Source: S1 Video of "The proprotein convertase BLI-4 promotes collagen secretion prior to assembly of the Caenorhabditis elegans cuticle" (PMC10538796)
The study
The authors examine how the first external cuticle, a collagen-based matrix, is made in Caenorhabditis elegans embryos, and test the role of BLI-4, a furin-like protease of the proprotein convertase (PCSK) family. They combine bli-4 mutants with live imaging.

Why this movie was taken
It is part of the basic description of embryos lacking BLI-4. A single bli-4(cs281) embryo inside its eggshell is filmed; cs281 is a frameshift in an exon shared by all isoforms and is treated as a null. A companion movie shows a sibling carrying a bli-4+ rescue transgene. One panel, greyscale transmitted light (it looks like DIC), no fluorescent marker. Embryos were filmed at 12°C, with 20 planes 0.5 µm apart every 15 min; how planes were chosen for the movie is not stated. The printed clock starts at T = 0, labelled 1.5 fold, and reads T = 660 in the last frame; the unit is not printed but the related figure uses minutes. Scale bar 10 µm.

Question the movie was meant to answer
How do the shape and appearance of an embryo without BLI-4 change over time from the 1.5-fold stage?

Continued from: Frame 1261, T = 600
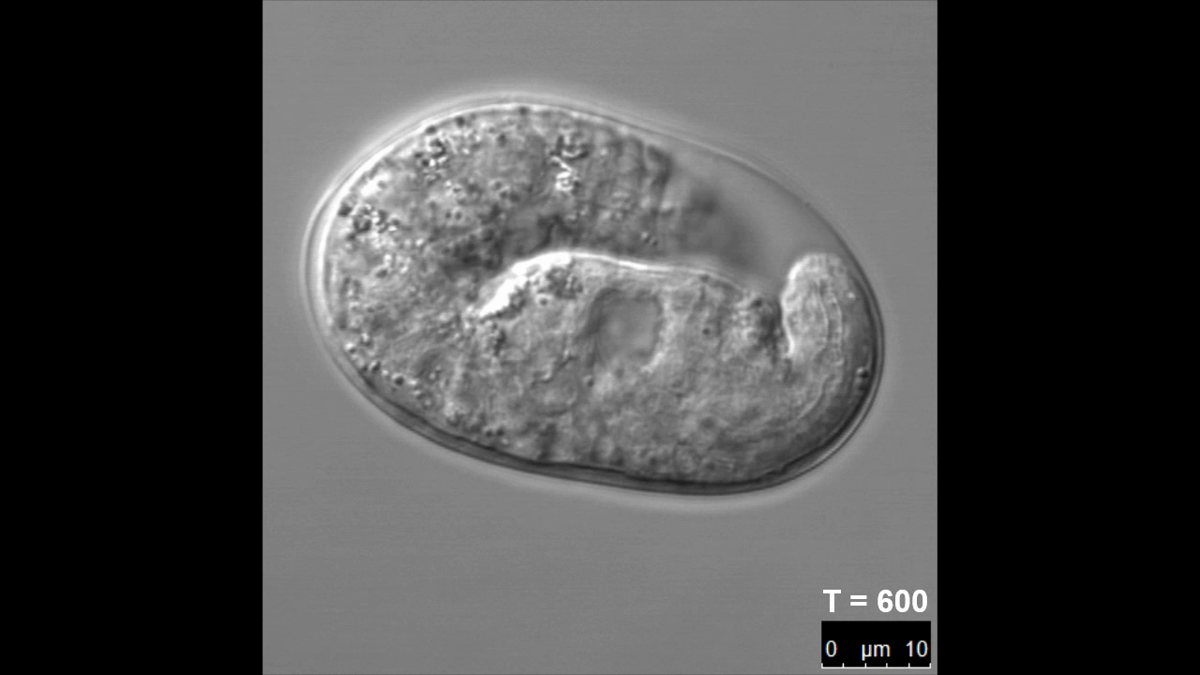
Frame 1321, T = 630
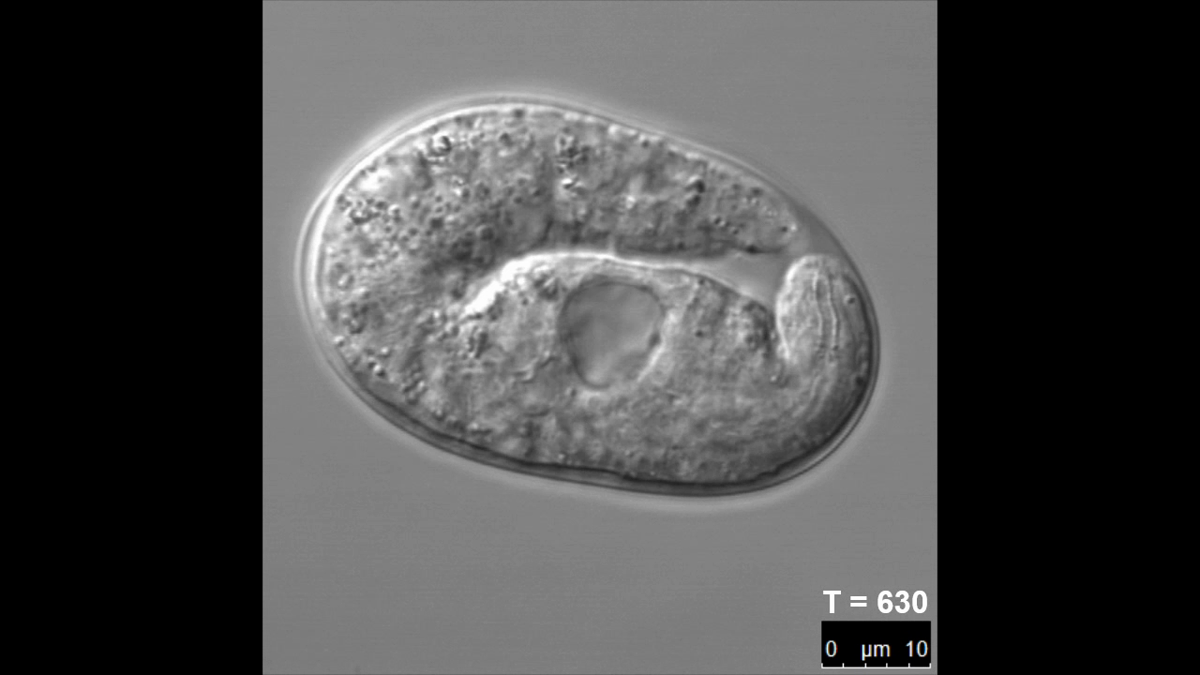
The embryo is clearly accumulating fluid in a closed internal space, which strengthens the view that the clear oval is a real swelling. It grows from about 6 µm across at T = 600 to roughly 7 by 8 µm at T = 615 and 9–10 µm at T = 630. Its border sharpens and becomes more rounded, as expected of a compartment under pressure. If it is roughly spherical, its volume has about tripled in 30 minutes, most of it in the second half. A focus shift may exaggerate this, but enlargement at each successive time point argues for real filling.

In other work, excretory tubes swell when their lumen blocks or their matrix lining fails (PMC4970718). The position near the inner edge, level with the posterior pharynx, fits, so a dilated excretory tube remains my leading guess; a pharyngeal or gut lumen or a vacuolated cell is not excluded.

The tail tip appears beside the nose at T = 615, and the tapering limb is sharp by T = 630. The nose-to-tail midline is then roughly 95 µm, about 1.7 shell lengths, which supports the near-two-fold estimate. The trunk stays thick, foregut lines persist, and no rupture is visible.

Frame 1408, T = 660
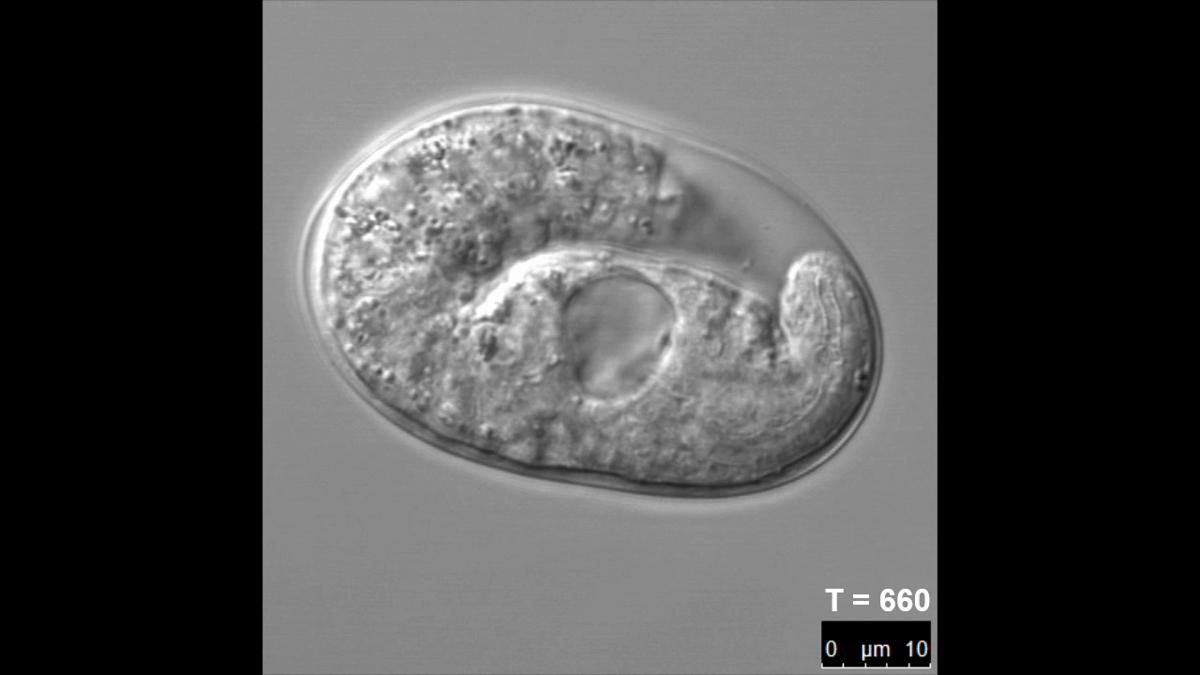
The embryo is still filling its closed internal space, which grows from about 9–10 µm across to roughly 11 µm at T = 660. If it is roughly spherical, its volume rises by about 40%, proportionally slower than in the preceding half hour. Its smooth border and the thin tissue beside the cleft remain intact. A dilated excretory tube with a failing matrix lining still fits, but the compartment's identity is unproven.

By T = 645 the in-focus tail limb ends abruptly at mid-shell, with a blurred, tapering shadow beyond it. The tail has probably tilted or slid out of focus, perhaps by weak muscle pull, so this is not evidence of sudden shortening.

The foregut lines persist and the trunk remains about 20 µm thick. Without BLI-4, this embryo elongates past two-fold, then apparently loses that shape and swells internally. It is still in its shell, although the rescued sibling had left its own by T = 525. Failed collagen support is the likeliest cause: in other work, the collagens DPY-17 and SQT-3 need BLI-4 for secretion (PMC11920829), and SQT-3 is needed to keep the elongated shape but not to reach it (PMC7712855). Matrix was never seen directly here.

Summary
The epidermis squeezes the embryo into a worm, muscle helps lengthen it, and apical matrix must then hold that shape. Without zygotic BLI-4, the first steps proceed: the embryo goes from 1.5-fold at T = 0 to two-fold by T = 45, and is labelled three-fold at T = 60. It changes posture between most frames until about T = 300, fitting muscle pulling on an attached epidermis. Up to T = 255 its trunk is about 15–16 µm thick, close to the rescued sibling. The trunk then thickens to about 18 µm at T = 270–300 and 19–20 µm from T = 330, as elongation is lost. A lump behind the nose is first seen at T = 270 and persists from T = 300. Large movements fade between about T = 300 and T = 405, leaving a single fold. Foregut lines show in the narrow nose from T = 375. At T = 630 the nose-to-tail path is roughly 95 µm, about 1.7 shell lengths. From T = 585 a clear internal space swells, reaching about 11 µm across at T = 660. The body surface never visibly ruptures, and the embryo does not hatch. Failed collagen-matrix support is the probable cause: the collagens DPY-17 and SQT-3 need BLI-4 for secretion (PMC11920829), and SQT-3 maintains elongation without being needed to reach it (PMC7712855).

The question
The movie answers mostly. This embryo elongates past two-fold (T = 0–75), thickens again mainly between T = 255 and T = 330, and ends short, thick and folded once, with an internal swelling from T = 585. The rescued sibling keeps a trunk of about 14–15 µm to T = 300, then becomes slimmer, keeps turning, and has left its shell by T = 525, so the failure goes with loss of bli-4. Peak length is not measured: overlapping limbs and changing focus hide it, and the printed three-fold label is its main evidence. Thickening is a proxy for shortening, since a different stretch of body could lie in the measured place early on. One embryo of each kind cannot show how typical this is, and matrix was not visible, so the mechanism remains inferred.

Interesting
1. A smooth-walled space beside the posterior pharynx fills over about 75 minutes (T = 585–660), roughly tripling in volume between T = 600 and T = 630. A faint crescent marks the place from T = 555. It could be a blocked or weakly lined excretory tube; a pharyngeal or gut lumen or a vacuolated cell is possible. Swelling is fairly certain, identity is not. Excretory duct, pore and canal markers, with tissue-specific bli-4 rescue, would test this.

2. Large movements fade between about T = 300 and T = 405, as or just after the trunk thickens and well before the swelling, while the sibling keeps moving until it hatches. Muscle attachments may fail, or a thick body may be wedged in its shell. Confidence is good for the decline, low for the cause. Imaging every second with muscle-attachment markers, and freeing embryos from the shell, would separate these.

3. The nose stays narrow and its foregut lines are visible on and off from T = 375 to the end, while the trunk is thick. Foregut lining may need BLI-4 less, or use maternal BLI-4 or another protease. Confidence is moderate for the lines, low for the explanation. Lining markers, electron microscopy and maternal depletion of BLI-4 would test it.

